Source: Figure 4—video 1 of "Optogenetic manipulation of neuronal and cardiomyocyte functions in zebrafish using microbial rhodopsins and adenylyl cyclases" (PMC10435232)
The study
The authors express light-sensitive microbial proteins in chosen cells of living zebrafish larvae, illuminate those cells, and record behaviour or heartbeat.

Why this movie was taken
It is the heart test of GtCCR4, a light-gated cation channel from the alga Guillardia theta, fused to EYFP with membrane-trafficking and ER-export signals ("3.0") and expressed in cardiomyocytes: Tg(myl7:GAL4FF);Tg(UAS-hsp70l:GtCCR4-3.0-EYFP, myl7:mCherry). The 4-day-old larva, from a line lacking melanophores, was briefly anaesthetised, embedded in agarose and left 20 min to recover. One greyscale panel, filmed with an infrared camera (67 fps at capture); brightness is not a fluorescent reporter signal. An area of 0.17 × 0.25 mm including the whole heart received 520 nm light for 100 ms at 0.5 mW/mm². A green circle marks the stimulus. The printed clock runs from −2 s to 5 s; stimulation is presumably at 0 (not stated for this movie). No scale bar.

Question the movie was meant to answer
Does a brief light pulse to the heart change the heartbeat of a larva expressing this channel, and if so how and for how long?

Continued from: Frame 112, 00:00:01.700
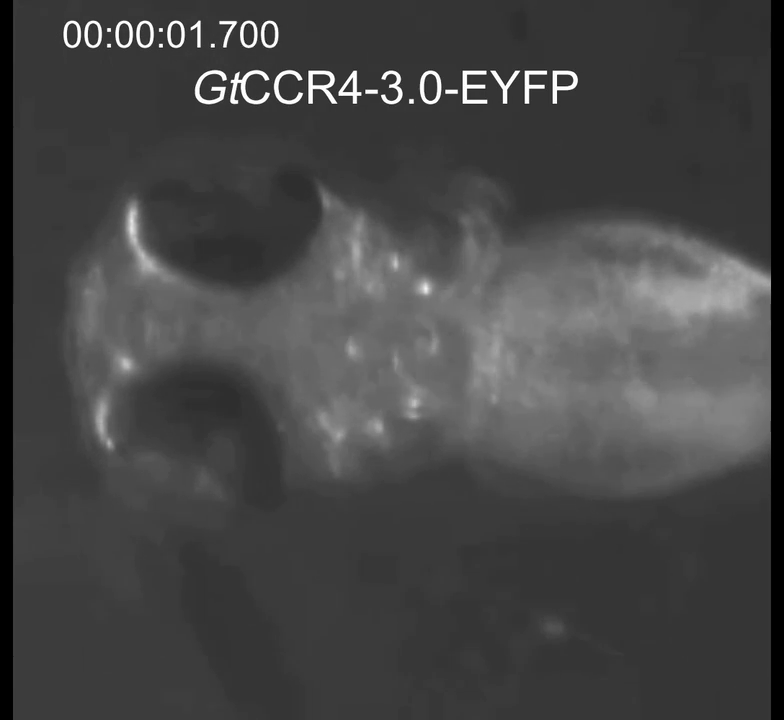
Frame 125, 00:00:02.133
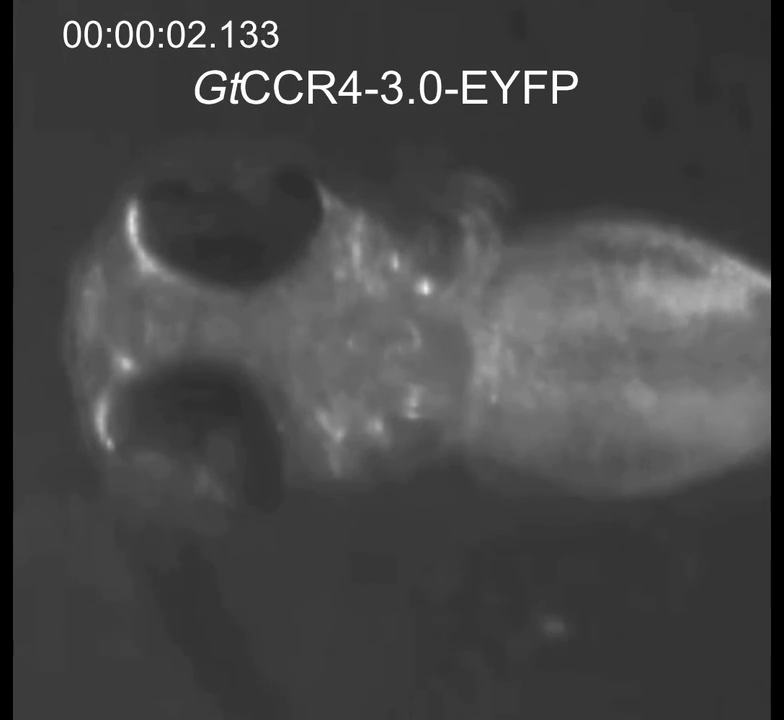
The heart completes about one and a half more pacemaker-driven cycles without pause, and its beat remains steady two seconds after the light. On the midline ahead of the yolk, the arcs and headward spot seen at 1.7 s join into the sinuous line at 1.77 s, fade by 1.83 s, reappear as small spots at 1.93 s and are clear again at 2.0 s. The line at 2.07 s and its weakening at 2.13 s then closely repeat 1.77 and 1.83 s, so the same wall sequence recurs after 0.30 s.

Clear phases from 0.8 to 2.0 s span four cycles averaging 0.30 s, within a few milliseconds of the 0.29 s baseline. A pacemaker still carrying a depolarising leak, or still clearing a large sodium load, would be expected to drift in rate as it recovered, and no such drift is visible. The large effect was the brief disturbance around the pulse, and rhythmic beating has held since.

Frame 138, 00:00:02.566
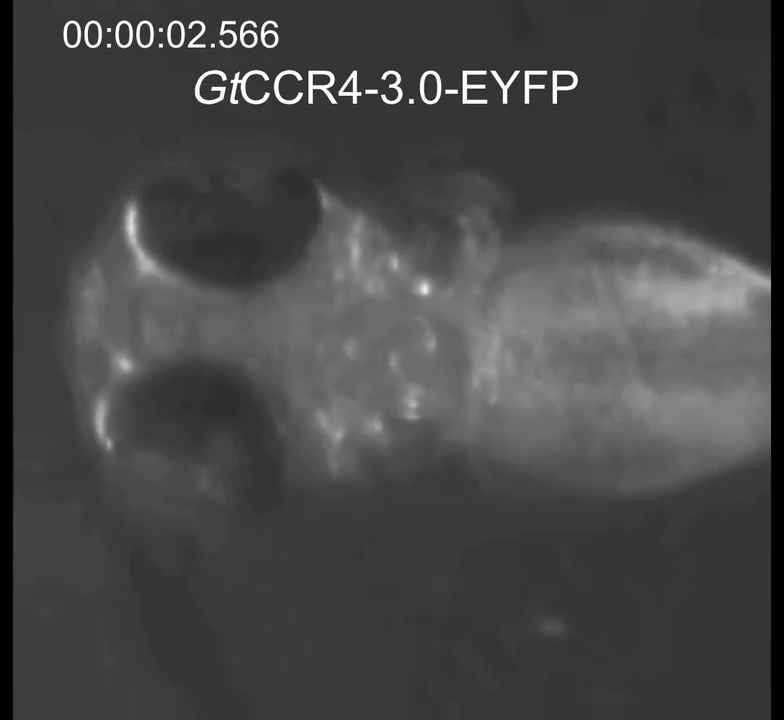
The heart runs through about one and a half more pacemaker-driven cycles with no pause, so two and a half seconds after the light its rhythm is still self-sustained. On the midline ahead of the yolk, the weak edge at 2.13 s fades further by 2.2 s. Separate spots and arcs, with the headward spot, appear at 2.27 s and join into the sinuous line by 2.33 s. They are faint through 2.43–2.5 s and clear again at 2.57 s, the same order of wall movement as before the pulse.

Successive beats start about 0.30 s apart, varying by only a few milliseconds. Such small variation is ordinary for a spontaneously firing pacemaker and shows no trend since the heart restarted. There is no firm evidence for a lasting effect of GtCCR4 on pacing beyond the brief disturbance at the pulse.

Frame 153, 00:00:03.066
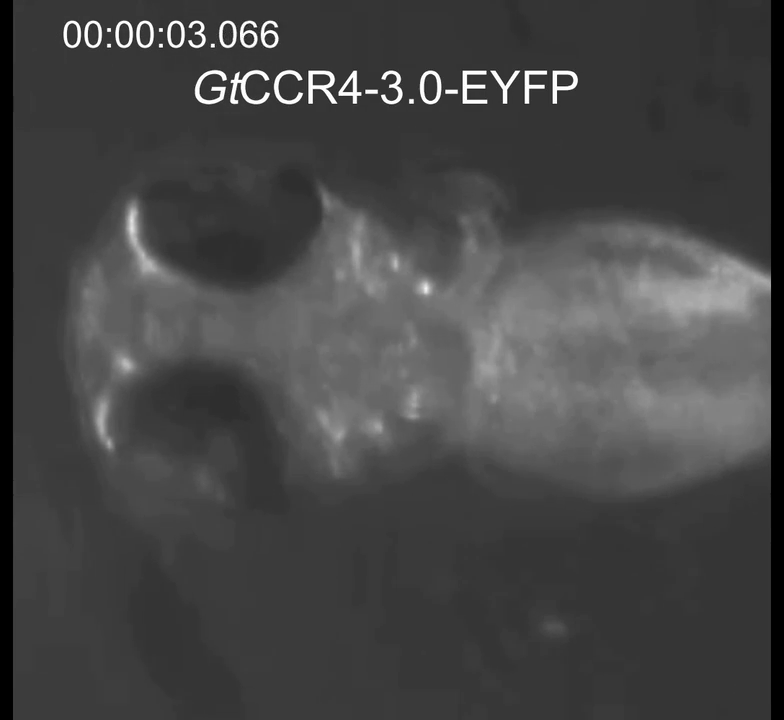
The heart continues its own rhythm three seconds after the light, completing about one and two-thirds more cycles without a pause. On the midline ahead of the yolk, the clear arcs and headward spot at 2.57 s soften into a curved line by 2.73 s and fade to traces at 2.8 s. They are clear again at 2.9 s, line-like at 3.0 s and faint at 3.07 s, so the walls repeat their usual order of movement. Beats still start about 0.30 s apart.

The darker gap before the yolk is broadest as the arcs fade and retreat headward, and narrows as they swing back while the front of the yolk is drawn slightly forward. This fits a blood-filled chamber at the inflow, probably the atrium, that refills while the chamber ahead empties and then empties into it at the start of each beat. The chambers are not labelled here, so the assignment remains an inference. No new light-related disturbance appears.

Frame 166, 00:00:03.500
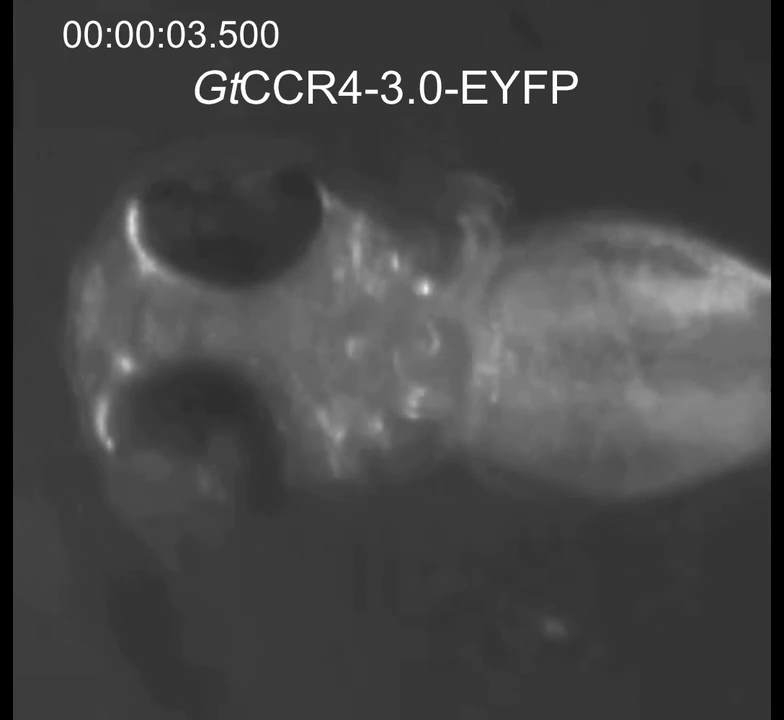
The heart completes nearly one and a half more pacemaker-driven cycles, and each cycle is a close copy of the last. On the midline ahead of the yolk, the faint traces at 3.07 s gather into small spots by 3.13 s, open into arcs with the headward spot at 3.2 s, join into the sinuous line at 3.27 s and weaken by 3.37 s. The spots and arcs return at 3.43 and 3.5 s, 0.30 s later.

The rear arc jumps toward the yolk within two or three frames as it sharpens, then takes about 0.2 s to retreat headward. If it marks the boundary between the chambers, the jump would be the inflow chamber rapidly filling the one ahead, and the slow retreat that chamber ejecting as the inflow refills.

Clear phases from 0.8 to 3.5 s now span nine cycles averaging 0.30 s, about 3.3 beats per second, only some 2% slower than the 0.29 s before the pulse. A change that small could be ordinary drift and cannot be credited to GtCCR4.

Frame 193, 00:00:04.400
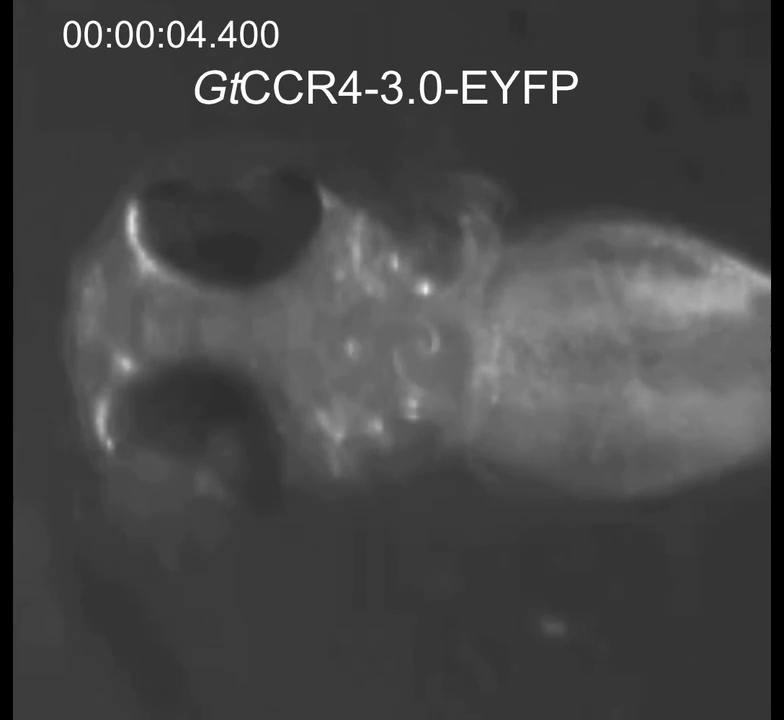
The heart goes through three more spontaneous cycles with no pause, so more than four seconds after the light its pacemaker and conduction remain steady. On the midline ahead of the yolk, the arcs and headward spot are clear at 3.5, 3.8, 4.1 and 4.4 s and weak or line-like in between. Clear phases from 0.8 to 4.4 s now span twelve cycles averaging 0.30 s, with no sign of a delayed arrhythmia.

The dark zone before the yolk again looks broader when the arcs are faint, at 3.67 and 4.27 s, and each beat again opens with a slight headward pull at the front of the yolk. This fits an inflow chamber and the chamber ahead of it filling and emptying alternately. A premature contraction or a second lost beat would interrupt this alternation, and neither occurs. Both the disturbance and the recovery therefore belong to the first half second after light onset.

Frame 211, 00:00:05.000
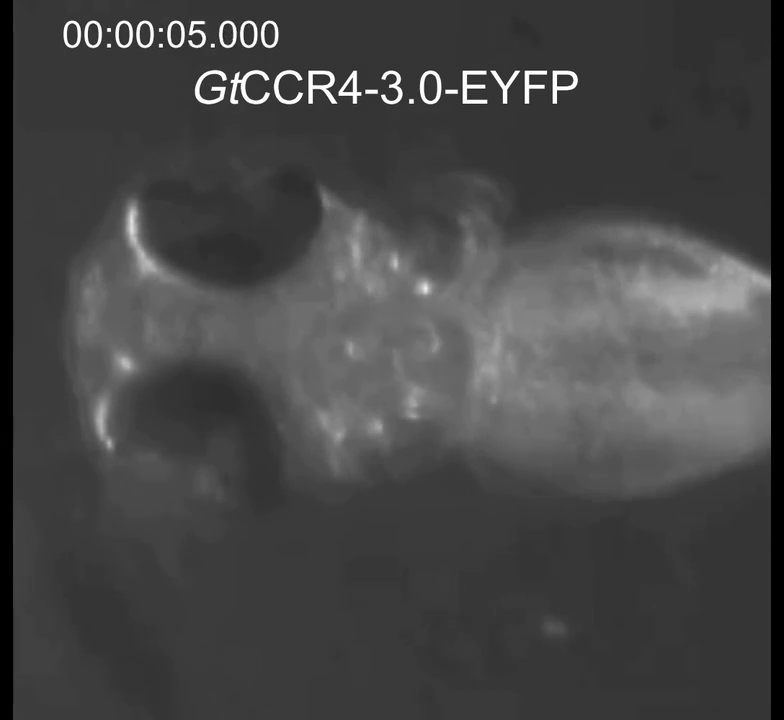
The heart completes two more spontaneous cycles and is still beating steadily when the movie ends. On the midline ahead of the yolk, the arcs and headward spot at 4.4 s join into the sinuous line by 4.5 s and weaken by 4.6 s. The same sequence runs from 4.7 s and restarts at 5.0 s. Beats still start 0.30 s apart, and clear phases from 0.8 to 5.0 s span fourteen cycles.

The movie's answer is that a 100 ms pulse disturbed about half a second of heartbeat. The inflow end was pulled abruptly headward within a frame or two of light onset, about 0.1 s before a beat was due, the due beat was then missing, and 0.63 s separated beats normally 0.29 s apart. Regular beating then held for over four seconds. Sodium entry through GtCCR4 probably triggered a premature contraction, whose refractory period, or a lingering depolarisation, blocked the next beat, but voltage was not measured. This movie also has no channel-free larva to exclude an effect of light itself.

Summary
The zebrafish larval heart normally beats because inflow pacemaker cells depolarise spontaneously and excitation spreads through coupled atrial and ventricular muscle. Before stimulation, each beat began with a slight headward pull on the tissue at the front of the yolk and a fast swing of wall-related arcs toward the yolk, followed by a slower retreat. Beats came every 0.29 s, about 3.4 per second, while the head and most of the yolk stayed still. The stimulus mark appeared at 0 s and was gone by 0.133 s. Under 520 nm light, GtCCR4 should admit cations, mainly sodium, and depolarise the cardiomyocytes. At 0.033–0.067 s the front of the yolk was pulled headward about four times as far as in ordinary beats, about 0.1 s before a beat was due. This was probably a light-triggered contraction of the atrium or inflow. The arcs made no fast swing then. The beat due at 0.14 s was missing, the edges drifted slowly, and a new beat began at about 0.47 s. From then to 5.0 s the heart beat steadily, averaging 0.30 s per cycle. Refractoriness after the early contraction, or a lingering depolarisation that kept sodium and calcium channels inactivated, probably blocked the missing beat. The movie shows movement, so these electrical steps are inferred.

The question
Yes: in this larva the pulse was followed by an early contraction-like pull at the inflow end, then a short pause, then recovery. The last beat before the pulse and the first after it began 0.63 s apart, about 2.1 normal cycles. One beat was lost and the next came only about 0.04 s later than the old rhythm predicted. The frames at 0.033 and 0.067 s show the pull; those from 0.133 to 0.43 s show the pause; those from 0.5 to 5.0 s show recovery. The movie answers partly: the pull, the lost beat and their timing are clear, but with one trial, unlabelled chambers and no channel-free larva, it cannot prove that GtCCR4 caused them or which electrical step failed. In another larva of the study, carrying the anion channel GtACR1, a 100 ms pulse of the same wavelength was followed by a pause until about 1 s with no outsized pull. This suggests that the channel shapes the response, though one larva each is thin evidence.

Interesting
1. The heart seems to have been excited before it paused. The outsized pull within about 0.03–0.07 s of light onset is clear; that it is an atrial or inflow contraction is likely but inferred. Voltage or calcium imaging of both chambers during the pulse, beside channel-free siblings, would test this.

2. The arcs made no fast swing during that early pull. Either the chamber ahead was still contracting or refractory, or both chambers were driven together so that one could not fill the other. I am confident of the missing swing, not of its cause. Pulses timed to different cardiac phases would separate these.

3. The pause lasted about 0.4 s after the early pull, much longer than GtCCR4 should take to close (about 40 ms in cultured cells, PMC10172181), and the rhythm returned nearly on its old schedule. Refractory muscle beneath an undisturbed pacemaker, or a reset pacemaker, would both fit. Repeating the pulse at varied times and comparing the next beat with the old schedule would tell them apart.

